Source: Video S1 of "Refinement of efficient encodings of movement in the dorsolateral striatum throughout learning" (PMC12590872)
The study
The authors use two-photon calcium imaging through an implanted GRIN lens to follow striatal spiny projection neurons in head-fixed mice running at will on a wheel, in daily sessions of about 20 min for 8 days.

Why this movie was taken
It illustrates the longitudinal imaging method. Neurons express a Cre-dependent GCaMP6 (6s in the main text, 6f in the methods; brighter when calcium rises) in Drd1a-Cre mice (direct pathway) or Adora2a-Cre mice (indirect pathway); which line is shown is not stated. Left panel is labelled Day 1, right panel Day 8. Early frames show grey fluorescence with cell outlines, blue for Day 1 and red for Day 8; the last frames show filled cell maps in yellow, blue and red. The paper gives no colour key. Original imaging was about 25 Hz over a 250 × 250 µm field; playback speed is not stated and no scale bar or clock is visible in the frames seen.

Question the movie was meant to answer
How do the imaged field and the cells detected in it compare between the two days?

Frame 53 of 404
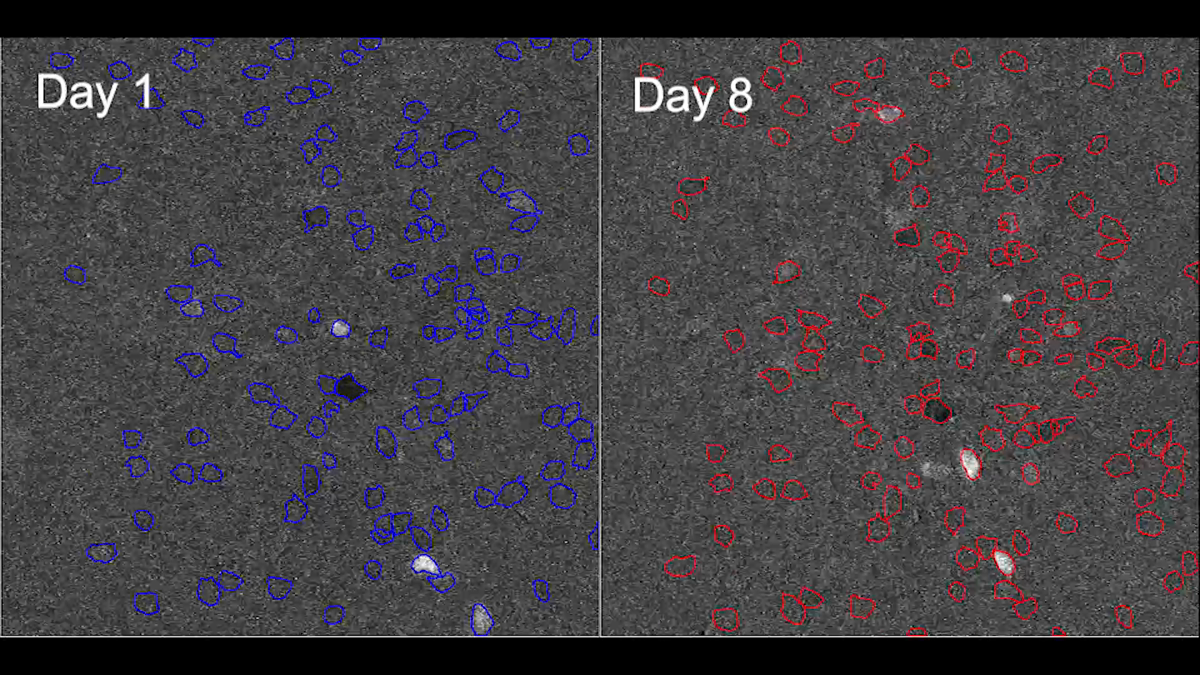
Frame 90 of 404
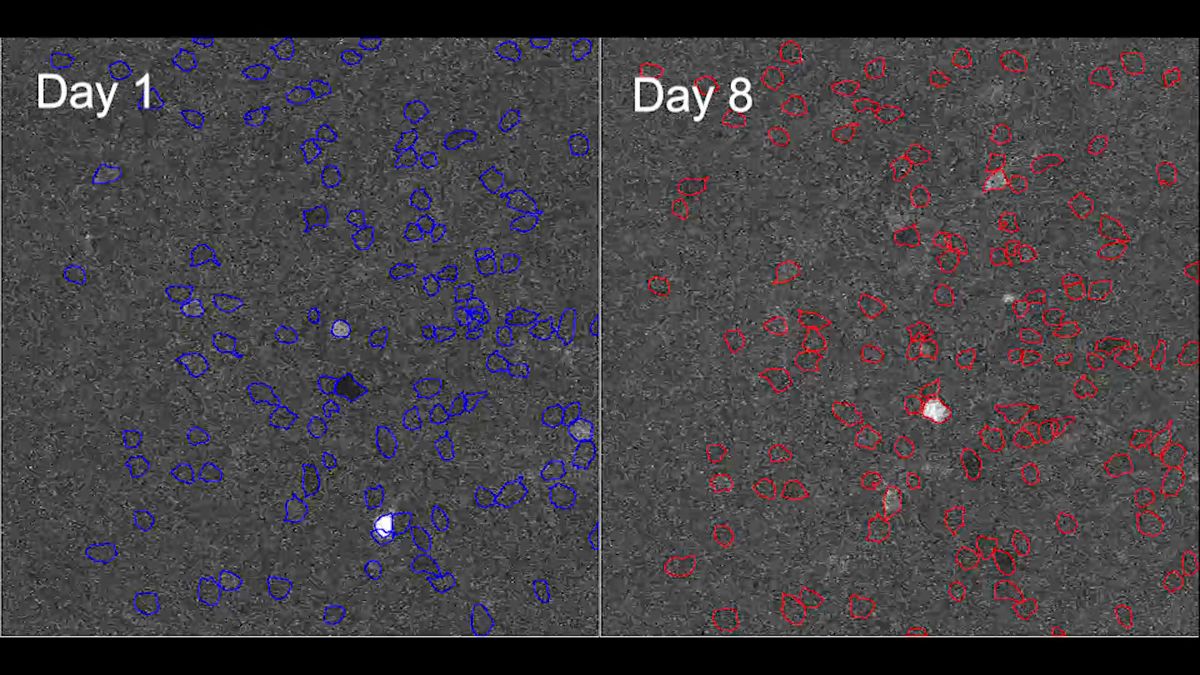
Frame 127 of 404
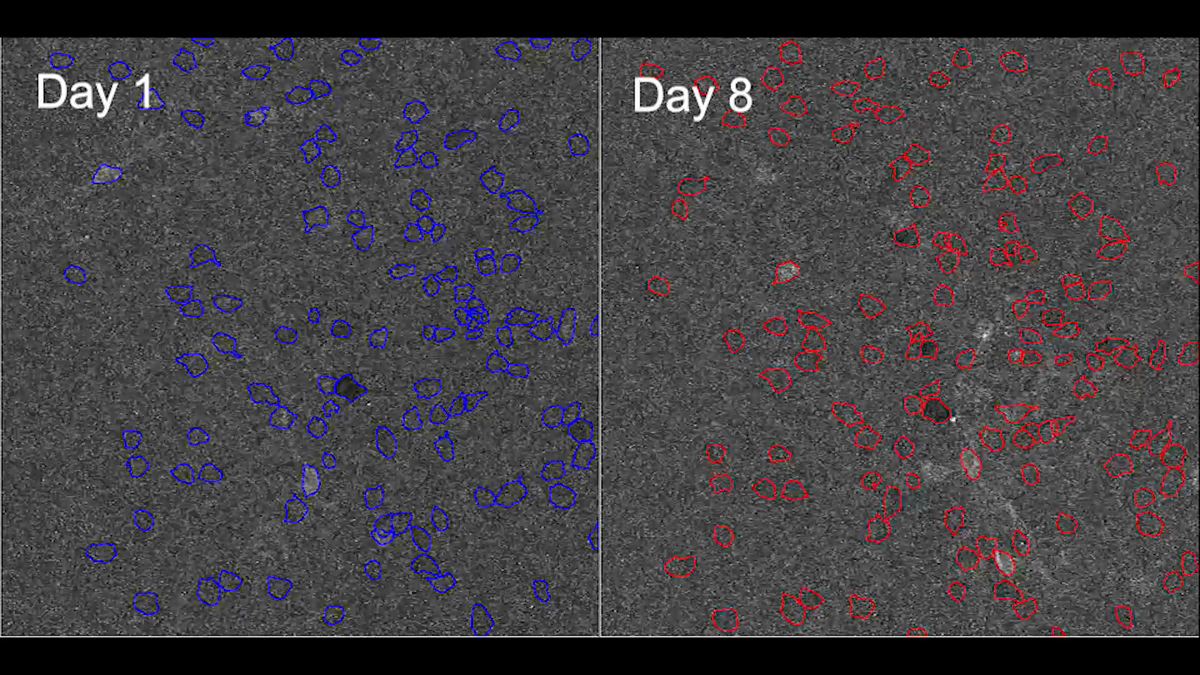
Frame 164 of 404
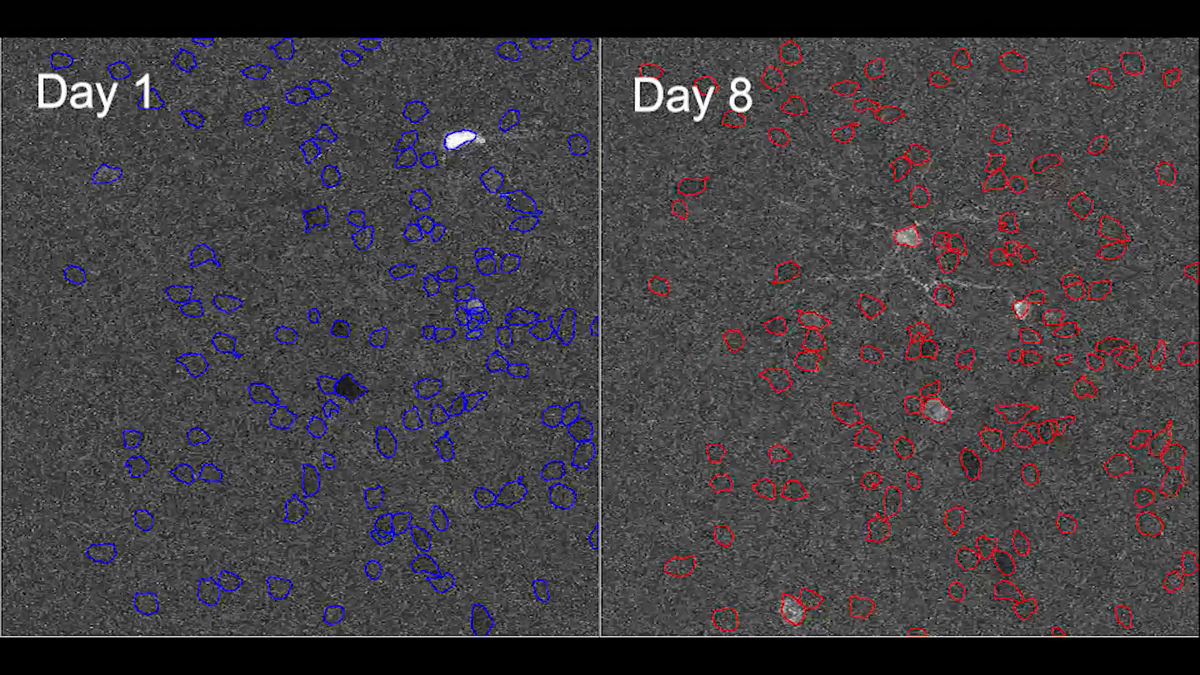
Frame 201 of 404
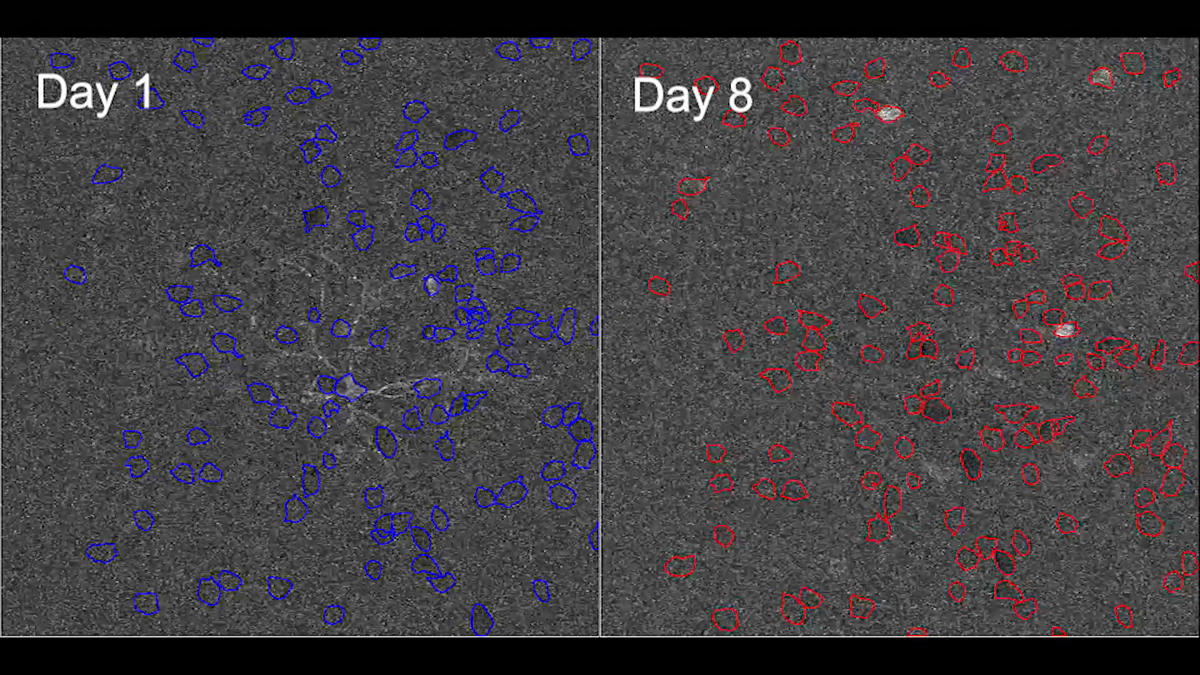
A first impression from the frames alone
A neuron pair fires jointly in every readable burst, on both days. Frames and notes: the two cells are bright together on Day 8 (51-53, 127, 226, 280-284) and their matches together on Day 1 (217-226), with no readable burst in only one of them. Established: nearby spiny neurons tend to be co-active and can share corticostriatal input; gap junctions between adult spiny neurons are sparse. Inference: stable shared excitation, or less likely direct coupling, has lasted a week. The round and upper neurons often fire alone, so obligate pairing is unusual in this field. The number of events is small.

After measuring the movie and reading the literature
Two striatal neurons share every large burst
In one short clip of mouse striatum, two separate neurons switched on in the same movie frame in all four of their clearly detected large calcium events (one on Day 1, three on Day 8), and in a fifth, fainter one during the fade-out, but what links them was not tested.

The deciding tests, all eight sessions and correction for wheel speed, cannot be run from this movie. What follows describes one pair in one short clip, and its cause is untested.

Spiny projection neurons fire sparsely, and neighbours are usually only slightly more co-active than chance. Here two neurons shared 4 of 4 detected large calcium events: one on Day 1 (frame 214) and three on Day 8 (49, 127, 219), each starting in both cells in the same frame. A fifth appears in the fade near frame 280. The cells match across days within about 2 pixels. Their correlation, 0.96 and 0.98, is the highest of several thousand pairs on each day, with runners-up at 0.67 and 0.68, and distance-matched pairs at 0.34 and 0.29.

The easy ways out fail. The bright lower cell at frames 28-62 is a third neuron beside the lower partner, not a solo burst. No other bright cell has a ghost at the same offset, the space between the somata is dark, surround subtraction leaves the correlation intact, and frames are not repeated.

Several measurements pull the other way. In quiet frames the two cells barely correlate (0.04 and 0.21), and frame-to-frame changes correlate less than the traces do. The upper cell has small bumps with no match in the lower one. A few other cells were active around three of the four onsets. Day 1 gives a single event (chance 0.013-0.017). The Day 8 coincidence, tiny per pair, is about 0.02-0.05 after allowing for 1,128 pairs (my arithmetic), and the pair was picked after the fact.

What links them is therefore open. Shared excitatory input is the ordinary account, already proposed for nearby striatal neurons in PMC12844889, the nearest paper I opened. It has to explain why no other cell follows closely although single striatal neurons are reported as unreliable. Direct coupling would explain exclusivity, and the upper cell's dendrites run beside the lower soma, but contact is not resolved and reported D1-cholinergic coupling is about 0.3%. Shared tuning caught in a short window remains a serious rival.

The source paper's text, four main figures and Figs S2, S3 and S9 contain no pairwise analysis; I read only the legends of the other supplementary figures. The joint events are confirmed. A lasting private link is only partly supported, and frequent solo events in the full sessions would refute it.

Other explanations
1. Chance or shared tuning sampled by a short clip (about 25%): two sparse cells that would separate in the full session. For: few events; Day 1 alone has coincidence probability 0.013-0.017; the pair was chosen after seeing it; on Day 8 the per-pair probability of 1.5e-5 to 4e-5 becomes about 0.02-0.05 after multiplying by 1,128 pairs (my arithmetic), so it is borderline. Other cells were active at frames 49 and 219. Against: the waveform match is an outlier on both days, and the frame-127 event came with the rest of the field quiet (1st percentile).
2. Direct electrical coupling or cytoplasmic continuity (about 18%). For: near-exclusive pairing, same-frame onset, dendrites of U running beside L. Against: contact is not resolved; quiet-frame r is 0.04 and 0.21; small bumps in U have no match in L; the D1-cholinergic coupling reported is about 0.3% (PMC8217616).
3. One cell seen twice, optical ghost, or L as a swelling of U (about 7%). For: L shows little arbor of its own in plane. Against: no other bright cell has a ghost at that offset (next best r 0.46 and 0.40; median 0.06-0.07); dark gap between somata; different decay on Day 1; L is a well-bounded soma-sized body.
4. Indicator-related aberrant calcium waves (about 5%). For: AAV GCaMP and slow plateau-like events. Against: published microwaves span 200-300 um, travel, and are hippocampal.
5. Looped frames, neuropil or brightness artefact (rejected): distant-frame noise correlation at most 0.065; ring subtraction leaves r at 0.95 and 0.98.

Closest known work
Nearest opened paper: PMC12844889 (opened, passages). Same: nearby dSPNs are co-active beyond shuffle, attributed to shared excitatory input. Differs: averages in 50-um bins. What is left as new is only one individually identified pair whose detected large events are all joint on two days a week apart.
PMC11057506 (opened, passages): very low, distance-independent pair correlations (about 0.005; soma pairs 0.02) and unreliable single cells; makes r of 0.96-0.98 unusual.
PMC8217616 (opened, passages): D1-cholinergic gap junctions in slices, coupling 0.3%; a possible kind of mechanism, but other cell pair and weak.
PMC8163504 (opened, passages): two-photon SPN ensembles; no pair analysis in the passages returned.
PMC11265795 (opened, passages): aberrant calcium microwaves; larger and travelling.
PMC8376248 (seen in search only): cortical ensembles stable for weeks. PMC2859939 (seen in search only): electrotonic coupling of cortical pyramidal cells.
Barbera 2016, Klaus 2017 and Parker 2018 are known here only as cited in opened papers.

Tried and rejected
Apparent solo bursts of the lower cell at frames 28-62: rejected, they belong to the adjacent cell N. Optical ghost at a fixed offset and duplicated frames: rejected. Neuropil or global brightness: rejected. Chance under rate-weighted placement: unlikely per pair on Day 8, borderline after correction, weak on Day 1. L leading U: seen in 4 of 4 but at most 0.3 frame and confounded, so not claimed. Sub-event coupling: looked for in quiet frames, r 0.04 and 0.21, so not supported on Day 1 and weak on Day 8. Could not be run: wheel-speed regression and the eight-session test.

